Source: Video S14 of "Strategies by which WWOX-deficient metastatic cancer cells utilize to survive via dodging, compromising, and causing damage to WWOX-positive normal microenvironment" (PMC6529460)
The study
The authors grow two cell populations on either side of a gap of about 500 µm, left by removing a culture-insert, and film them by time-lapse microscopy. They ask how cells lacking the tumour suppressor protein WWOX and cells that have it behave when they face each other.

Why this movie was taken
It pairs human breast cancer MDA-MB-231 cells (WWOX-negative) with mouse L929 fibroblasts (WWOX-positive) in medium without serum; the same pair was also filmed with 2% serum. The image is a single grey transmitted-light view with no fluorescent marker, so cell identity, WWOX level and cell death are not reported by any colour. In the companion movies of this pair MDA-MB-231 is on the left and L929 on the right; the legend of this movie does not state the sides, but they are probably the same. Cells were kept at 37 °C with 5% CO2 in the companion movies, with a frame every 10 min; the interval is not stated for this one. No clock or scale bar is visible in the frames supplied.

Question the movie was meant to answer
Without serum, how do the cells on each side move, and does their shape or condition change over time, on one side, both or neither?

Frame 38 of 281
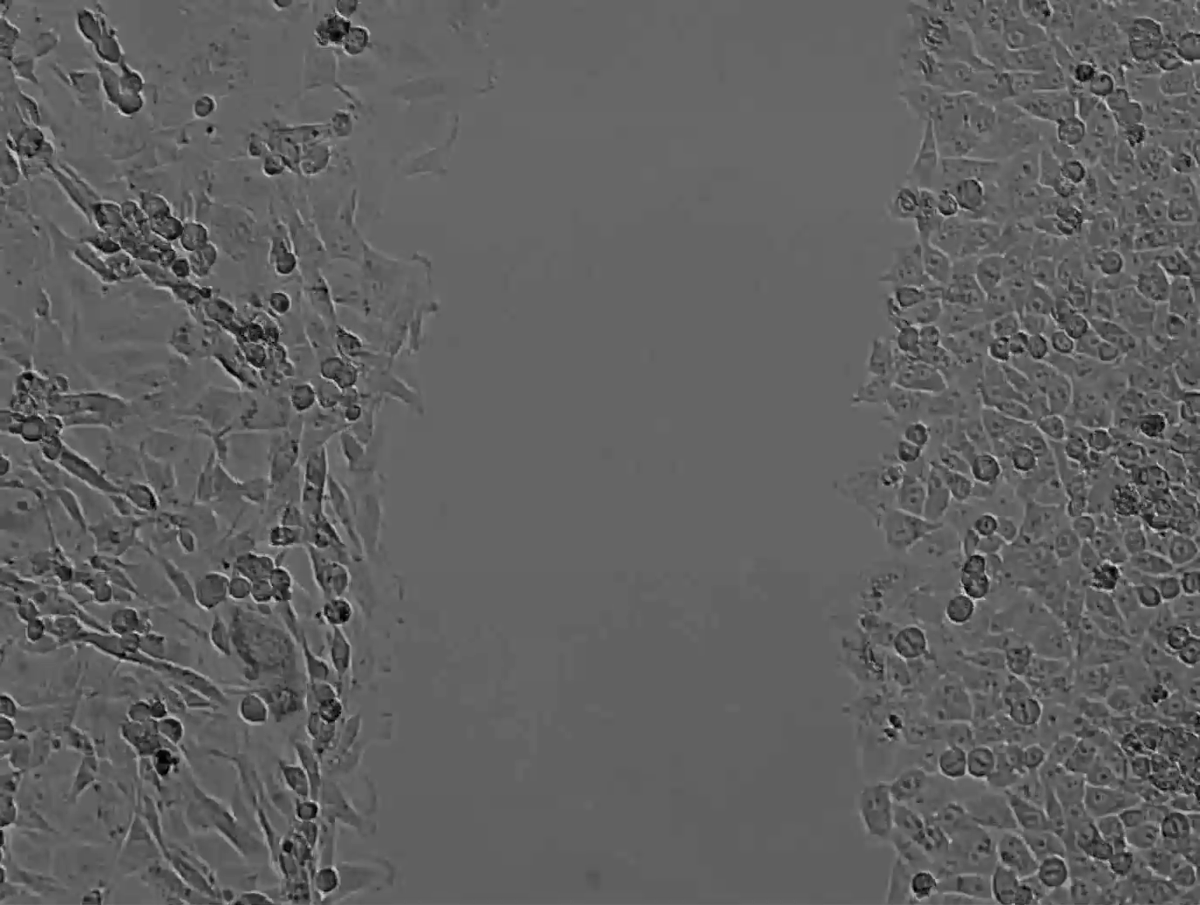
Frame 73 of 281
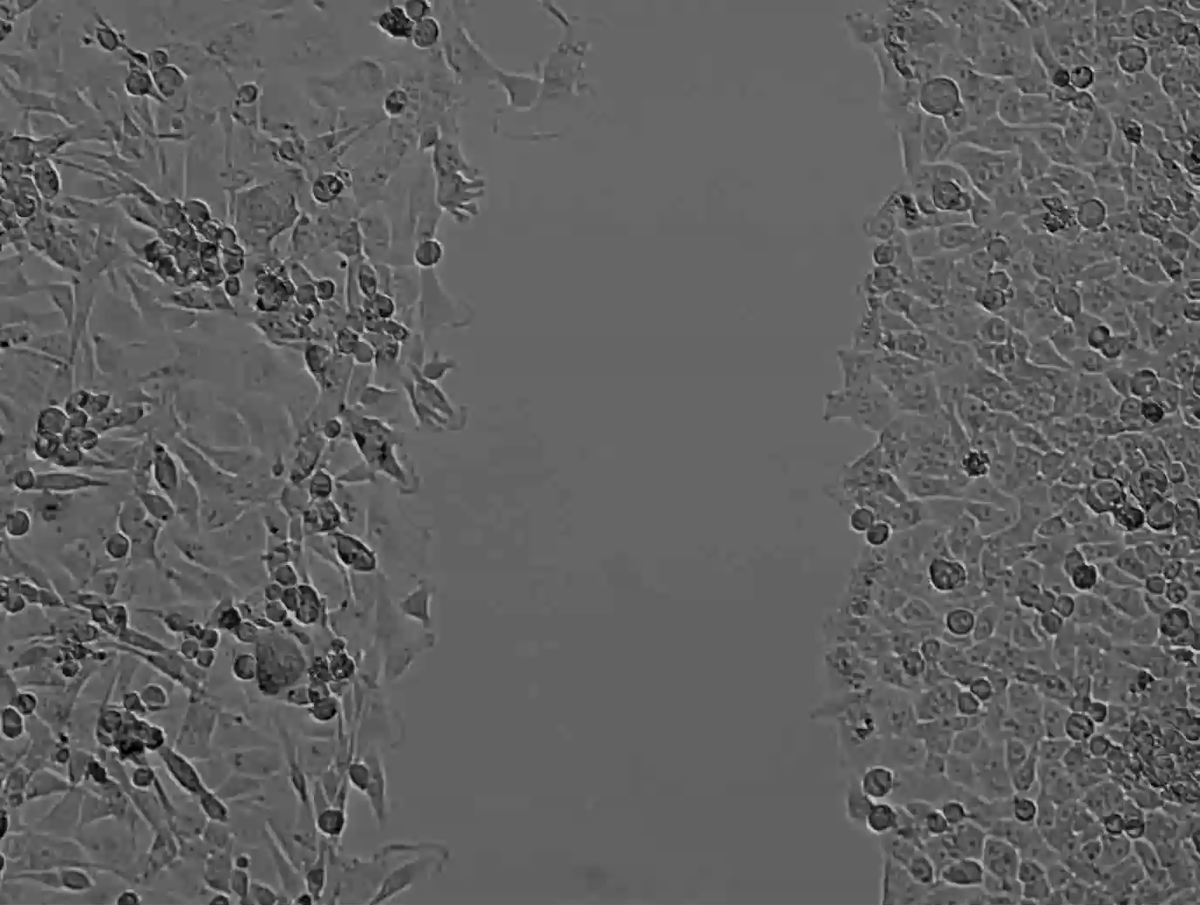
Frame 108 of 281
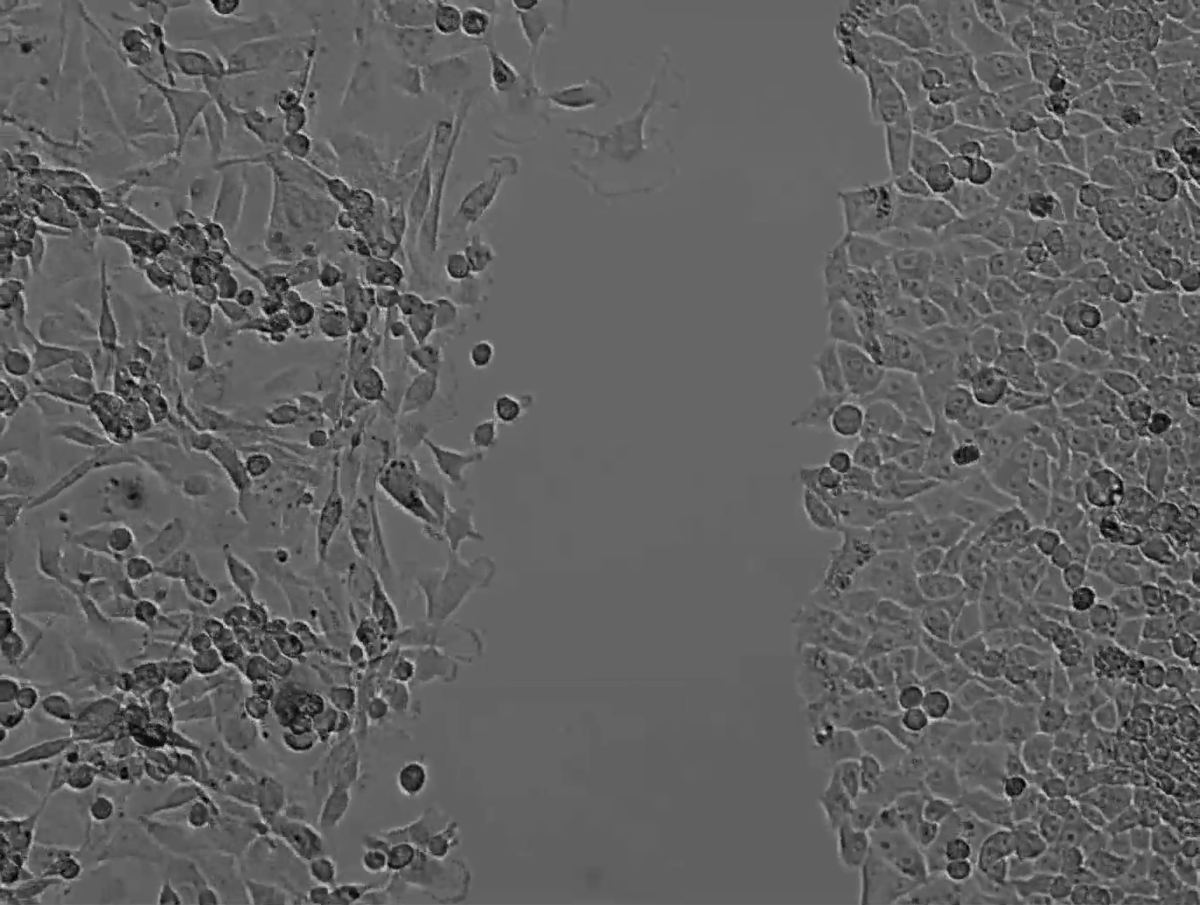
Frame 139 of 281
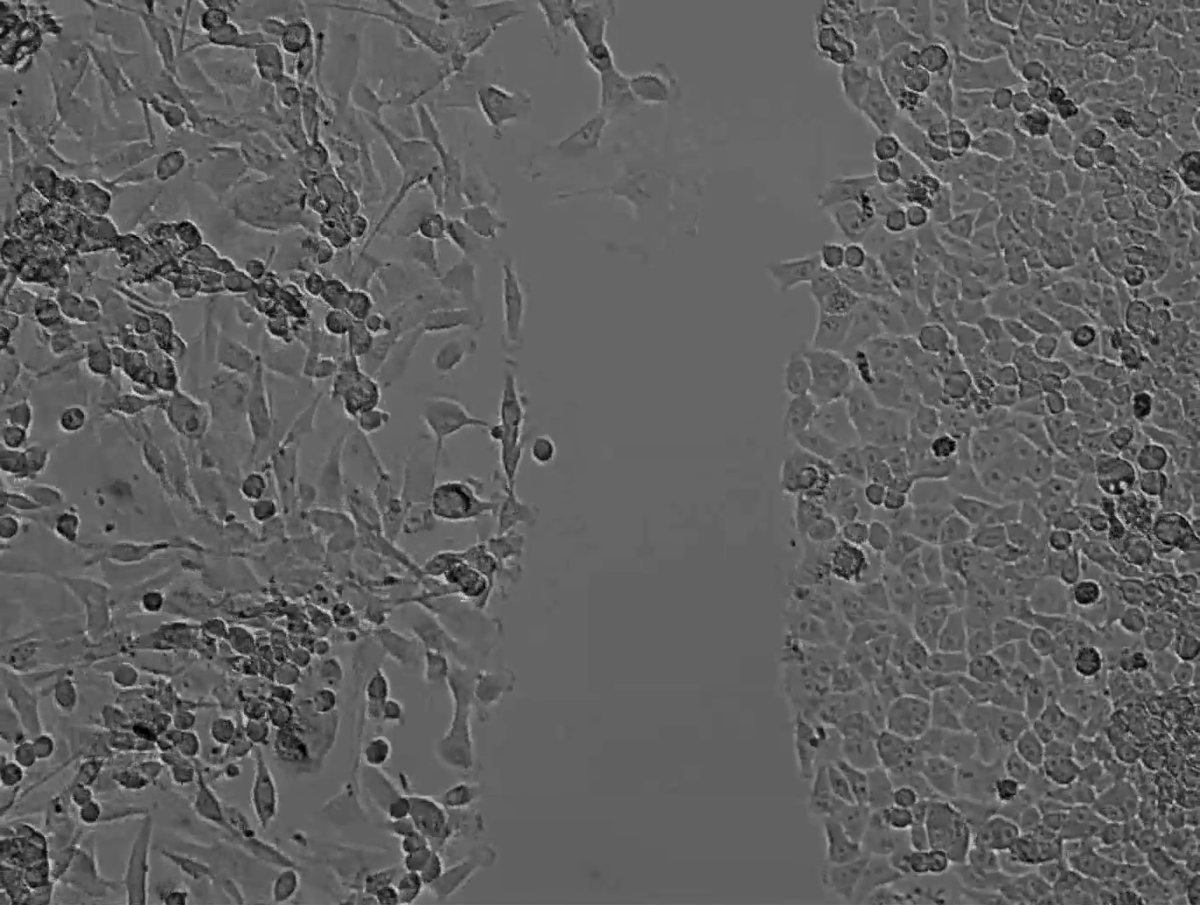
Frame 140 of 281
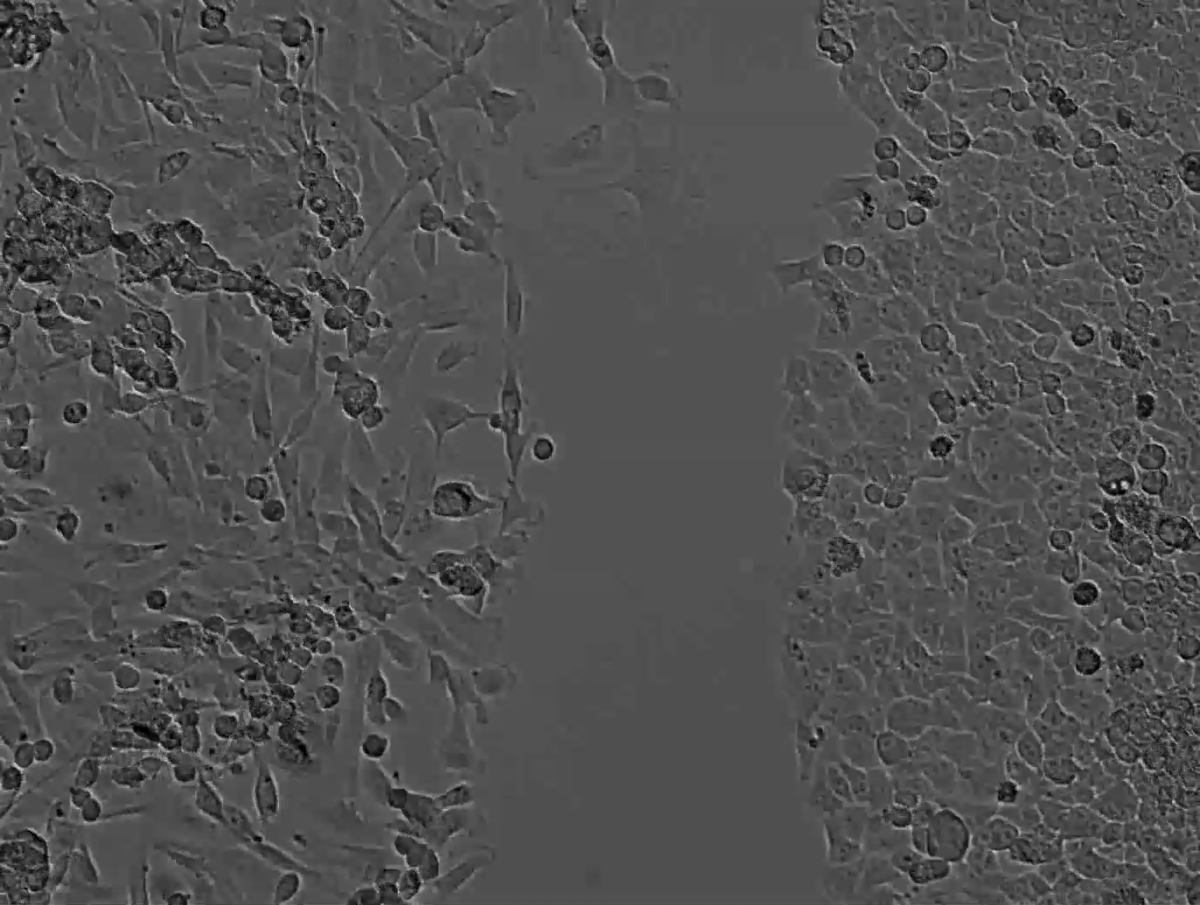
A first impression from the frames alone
Dark, shrunken cells build up in the right sheet long before any contact, and away from the front. Strongly dark bodies in a fixed strip of the right sheet rose from about two at the start to about nine by frame 115 and about twenty late on. Populations first touched near frame 206, so the rise needs no contact, and it is deepest in the densest cells, not at the face nearest the left cells. A signal diffusing from the left would be expected to act first at the front unless edge cells are protected. Crowding or serum lack acting on dense interior cells, or an edge survival advantage, are inferences that fit at least as well. Death is inferred from shape; no dye reports it.

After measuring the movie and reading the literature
Dying-looking cells appear throughout the fibroblast sheet
In one serum-free movie, mouse fibroblasts facing cancer cells blebbed and shrank into long-lasting dark balls before the two sheets met; early on (14 events) this showed no preference for depth, and later 12 of 19 events lay in the deepest part of the sheet in view, where there may simply be more cells.

Three things this finding needs are missing: L929 alone without serum, a dye for death, and a valid map of cell density. The first two do not exist in the material; the third I tried and failed to make. What follows concerns one movie and one field.

L929 fibroblasts on the right undergo an apoptosis-like change long before the cancer cells arrive. A cell becomes granular, blebs, then condenses into a dark ball that can last over a hundred frames. Persistent bodies rise from 6 at frame 38 to 12 at frame 115, 29 at frame 206 and about 40 by frame 241. The narrowest gap is still 266 pixels at frame 115, so contact is not needed. The brightness step at frame 140 does not cause the rise.

The claim that death avoids the front and gathers deep is half right. The first reader named the test: count first appearances, not lasting bodies. Before frame 140 the 14 curated onsets show no depth bias (p=0.27; uncurated 20, p=0.59), which goes against the claim. Between frames 140 and 206, 12 of 19 lie more than 300 pixels behind the front, with 5.9 expected (p=0.0008; uncurated 16 of 27 against 8.4). This late excess needs care. My segmentation misses the finer cells visible deep in the sheet, so the expectation is nearly per area. If deep cells were twice as dense as assumed, about 9 of 19 would be expected and the excess would not be significant. Onsets in rounded-cell piles are also not independent.

Edge protection is not established: 1 of 33 onsets in the front 60 pixels against 3.9 expected (p=0.09), but 5 of 47 against 5.5 before curation, and I had discarded four debris-like edge tracks. The local-density test showed no link (p=0.36 to 0.70), although the same failed segmentation underlies it.

My preferred explanation remains starvation acting on the sheet, with extra late death where cells are many or piled, at about even odds. Neither cause was tested. A steep killing gradient from the left does not fit, since neither period is front-biased, but a nearly uniform factor from the cancer cells is not excluded, and the onset rate does rise as they approach. The companion movies allow no matched count, and dark bodies on the left were not classified.

The paper already reports the main fact and arrows about twenty dark cells, mostly interior, in Fig. S10b. The same group later reported L929 death without contact using another opposing line. What remains is a caveat on when and where onsets occur, not a new phenomenon.

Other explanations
1. A factor from MDA-MB-231 (the paper's view), about 25% as main cause. For: the paper reports few dying L929 in 2% serum and none with MIF antibody, and remote death in the MEF pair; onset rate rises as the left cells approach (7, 7, 19 events). Against a steep gradient: no front bias in either period. Not excluded: a factor nearly uniform in the dish, or one acting on stressed cells. Starvation time rises in step with approach.
2. Late depth bias produced by unmeasured cell number, repeat detections in piles (tracks near (1113, 500-533) and (1090-1160, 830-900)) and field geometry, about 15%. For: density under-measured; depths beyond 300 px exist mainly late, so depth, place and time are confounded. Against: clear single bleb-to-ball sequences, and the null is matched by frame.
3. True survival advantage at the free edge, about 10%. For: 1 of 33 curated in front 60 px, 3.9 expected. Against: p=0.09; 5 of 47 against 5.5 uncurated; four edge tracks (7, 13, 19, 33) were discarded as debris-like, which creates part of the deficit; edge bodies may float away.

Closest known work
Nearest, both opened in passages: PMC6529460 (source), same movie and death, arrowed in S10b. PMC8211909 (same group): L929R cause L929S death 'without physical contacts' from under 500 um, in a propidium iodide assay; different opposing cell, no depth map in the passages read. Left as new: only the timing and depth of onsets (no bias before frame 140, deep excess after), from 33 curated events in one movie.
PMC4745711 (opened in passages): overcrowding and serum lack as related stresses; no spatial map.
PMC7498264 (opened by keyword): dense cores of expanding sheets; no death map in the passage returned.
PMC4848481 (not opened, abstract): compaction kills scribble-silenced MDCK via p53.
PMC13621968 (not opened, abstract): starvation-triggered extrusion in epithelia.

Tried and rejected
Illumination step as cause of the rise: rejected. Watershed density map: failed, constant object size; its null result on local density is reported but cannot be trusted. Spectral texture scale: weak, irregular. Hand counts in enlarged windows: abandoned, borders unclear. Edge protection: not significant. Matched count in companion movies: prevented by focus and contrast. Left side: dark bodies and clumps also present (raw count 26 at frame 38, 43 at 281), not classified, so one-sidedness is not shown. Not run: depth test without the piles; blind re-curation.

